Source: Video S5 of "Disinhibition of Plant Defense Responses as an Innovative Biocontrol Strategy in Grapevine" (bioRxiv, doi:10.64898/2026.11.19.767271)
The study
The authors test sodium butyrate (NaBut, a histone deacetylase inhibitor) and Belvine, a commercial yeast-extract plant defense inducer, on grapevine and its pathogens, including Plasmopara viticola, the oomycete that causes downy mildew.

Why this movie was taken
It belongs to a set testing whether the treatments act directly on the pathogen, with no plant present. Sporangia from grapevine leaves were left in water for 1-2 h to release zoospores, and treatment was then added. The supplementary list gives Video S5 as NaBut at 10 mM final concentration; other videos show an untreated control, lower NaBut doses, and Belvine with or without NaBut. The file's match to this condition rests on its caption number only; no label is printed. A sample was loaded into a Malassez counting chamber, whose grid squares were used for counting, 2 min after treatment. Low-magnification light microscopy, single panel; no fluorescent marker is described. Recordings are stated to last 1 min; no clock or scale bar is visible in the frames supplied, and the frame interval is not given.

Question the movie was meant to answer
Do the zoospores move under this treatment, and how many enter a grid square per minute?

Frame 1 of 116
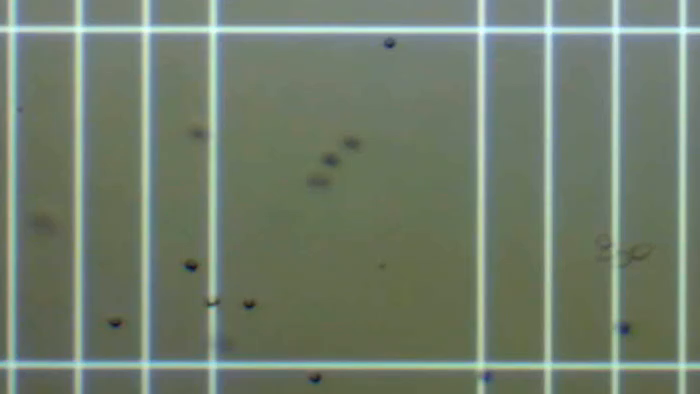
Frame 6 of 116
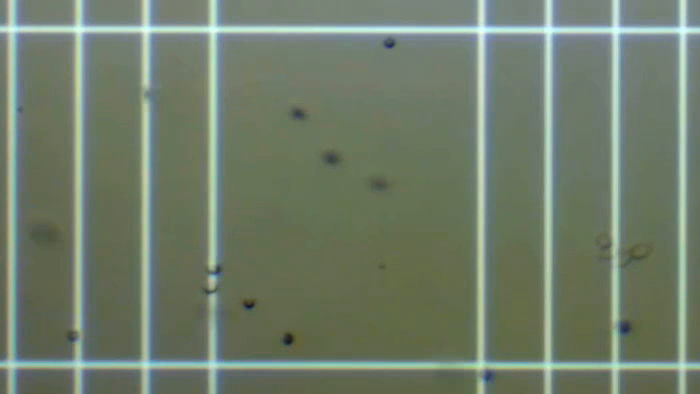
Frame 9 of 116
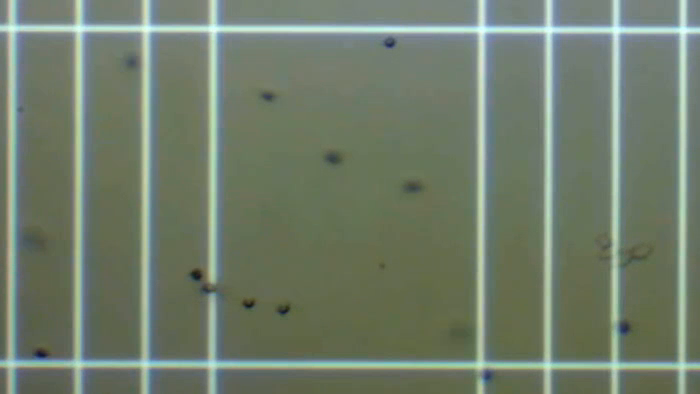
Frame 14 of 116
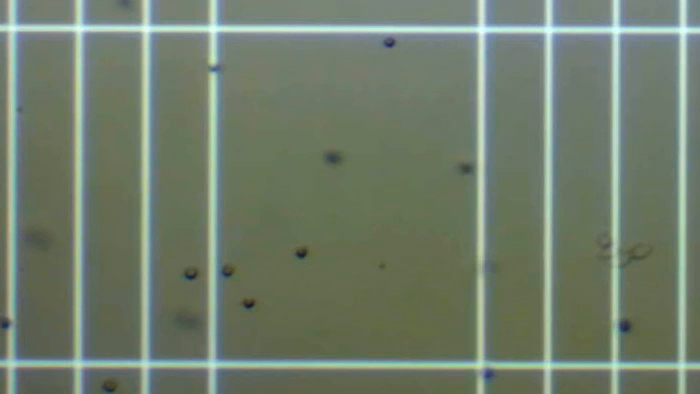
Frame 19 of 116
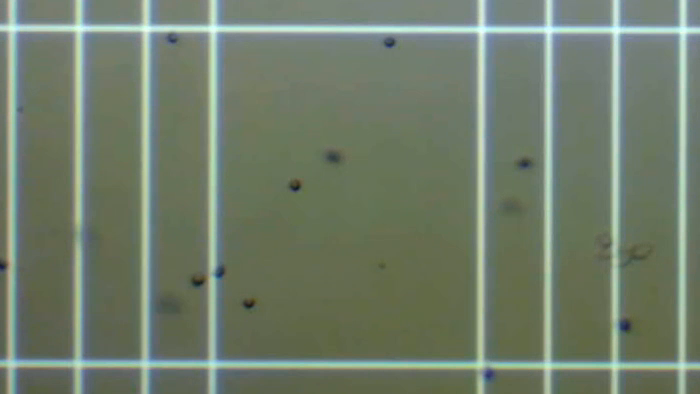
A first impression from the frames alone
A deep cell that looks immobile starts swimming, parks again, then leaves again. Seen: a very blurred body scarcely shifts from about frame 1 to 17, travels inward by frame 27, stays within about 10 µm to about frame 47, then moves off and apparently loops through the strips. The notes treated blurred still bodies and blurred swimmers separately; this seems to be one cell doing both. Inference: long arrests are not limited to cells at the grid plane. It may be parking at the opposite glass surface or pausing in mid-water, and an apparently stationary cell can still be motile.

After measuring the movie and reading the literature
A blurred zoospore slows, swims, stops, swims again
One out-of-focus downy mildew swimming spore crept in place, swam about 90 µm, held within about 7 µm for some 20 frames, then swam off on a wide loop, so a spore that looks still in a short clip may still be able to swim.

A zoospore that looks parked may only be between runs. That rests here on one blurred cell in one movie. What made it stop, how long the stop lasted in seconds, and its height during the main stop are all untested.

In the movie captioned as 10 mM sodium butyrate, the first reader's observation holds. Tracking (sheets) follows one body from frame 1 to 98. It creeps round a small hook of about 16 µm in frames 1-16, so 'scarcely shifts' is too strong. It then travels about 93 µm, stays within about 7 µm in frames 28-46, and leaves on a loop of roughly 480 µm. An independent detector found the second stop. A backward search seeded only at frame 60 recovers the same track with no deviation above 20 µm, so the suggested refutation, two different cells, fails. Synthetic still spots jitter by 0.5-1.0 µm per frame; the cell moves about 2 µm per frame when slow and 9-13 µm in runs. A passive cell drifts about 0.14 µm per frame.

Depth is weaker. Blur width in the first spell matches the later run, but spot amplitude differs, and the second stop gives one usable frame beside a grid line. Upper glass or mid-water cannot be decided. A neighbouring blurred cell sharpens while lingering, so lateral stillness may sometimes hide vertical movement.

A drug effect is not shown. Slow frames are commoner here (13%) than in control (1%) or at lower doses (2-4%), in line with the paper's reduced motility at 10 mM. But long stops number 2 of 28 moving fragments here (the focal cell and one focused cell) against 2 of 114 elsewhere, both in the 0.1 mM movie, and 0 of 38 in control; neither difference is significant. Blurred cells in the other movies were followed for too few frames to test whether this deep behaviour is absent there. Belvine plus butyrate showed no movers.

If 116 frames span the stated minute, the second stop lasts about 10 s; a Brownian check was inconclusive and leaned shorter.

The zoospore figure, Figure S3, and the text read report counts and percent motility only; Figure 4 shows infection, not movement. The nearest opened work shows Phytophthora zoospores stopping for about 0.4 s and resuming. I found no long reversible stop reported for this species in a short search. The observation is real and mostly ordinary; its use is as a warning that short windows can misclassify pausing swimmers as immobile.

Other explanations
1. Different cells at the two sites (0.04): backward search recovers the same track; neighbours are separated.
2. Passive drift or convection (0.02): wrong speed and shape; neighbouring directions differ.
3. Vertical swimming disguised as a stop (0.15): for spell 1 the width is unchanged against run 2, which counts against it; for stop 2 it is nearly untested (1 usable frame). Such cases may exist here: blurred cell B sharpens (peak about 17 to 40) while lingering.
4. Effect of 10 mM NaBut (0.25 as contributor): frames with net speed <2 µm/frame 13% versus 1% in control and 2-4% at lower doses; median speed 7.2 versus 8.9-10.2 µm/frame. Against: long stops are 2 of 28 moving fragments here, versus 2 of 114 in S1-S4 (Fisher p=0.17) and 0 of 38 in control (p=0.18). One movie per dose; fragments are not independent cells (the focal cell itself is two fragments).
5. Ordinary brief turning stop with a misread clock (0.35, overlaps the best explanation): 116 frames in a stated minute gives 0.52 s/frame and about a 10 s stop, but the Brownian slope of one passive cell (0.010-0.020 versus 0.063 µm²/frame expected in free water at 0.52 s) points to shorter intervals or to nearness to glass.

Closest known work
Nearest: PMC9068220 (opened, passages). Phytophthora parasitica zoospores alternate runs (mean 1.0 s) with turning stops (mean 0.37 s), speed occasionally near 0, then resume. Same: one cell stops and resumes. Differs: species, no treatment, shorter stops. Left as new: only a possibly longer stop in one P. viticola cell, if the clock is 0.52 s/frame.
PMC11554144 (opened, passages): Phytophthora run-and-tumble; tumbles typically within a second, speed falls and recovers.
PMC5114239 (opened, passages): P. viticola controls swim helically for hours; macrotetrolides slow cells or make them spin in tight circles, then halt permanently and mostly lyse. Same species; differs in being irreversible.
PMC8921600 (opened, passages): calcium antagonists alter Spongospora zoospore paths; no stop-and-resume in the passages read.
PMC7616082 (abstract opening only): long quiescent stops in an octoflagellate alga.

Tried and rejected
- Nearest-neighbour trackers lost the faint cell at grid lines; a first path search lost it after frame 73.
- A low-threshold pause count gave 10 'pauses' in the main movie, nearly all on grid lines, and missed the focal stop; discarded. The noise-normalised version finds the focal stop, split into two hits.
- A background-subtracted fit to the passive cell failed; redone with a spatial high-pass.
- One Video S2 track at (254,91) is a stationary spot, not a pause.
- Brownian clock: inconclusive.
- 'Constant blur through stops and runs' was narrowed: stop 2 has 1 usable frame and amplitude changes.
- Dose effect on long stops: not significant.

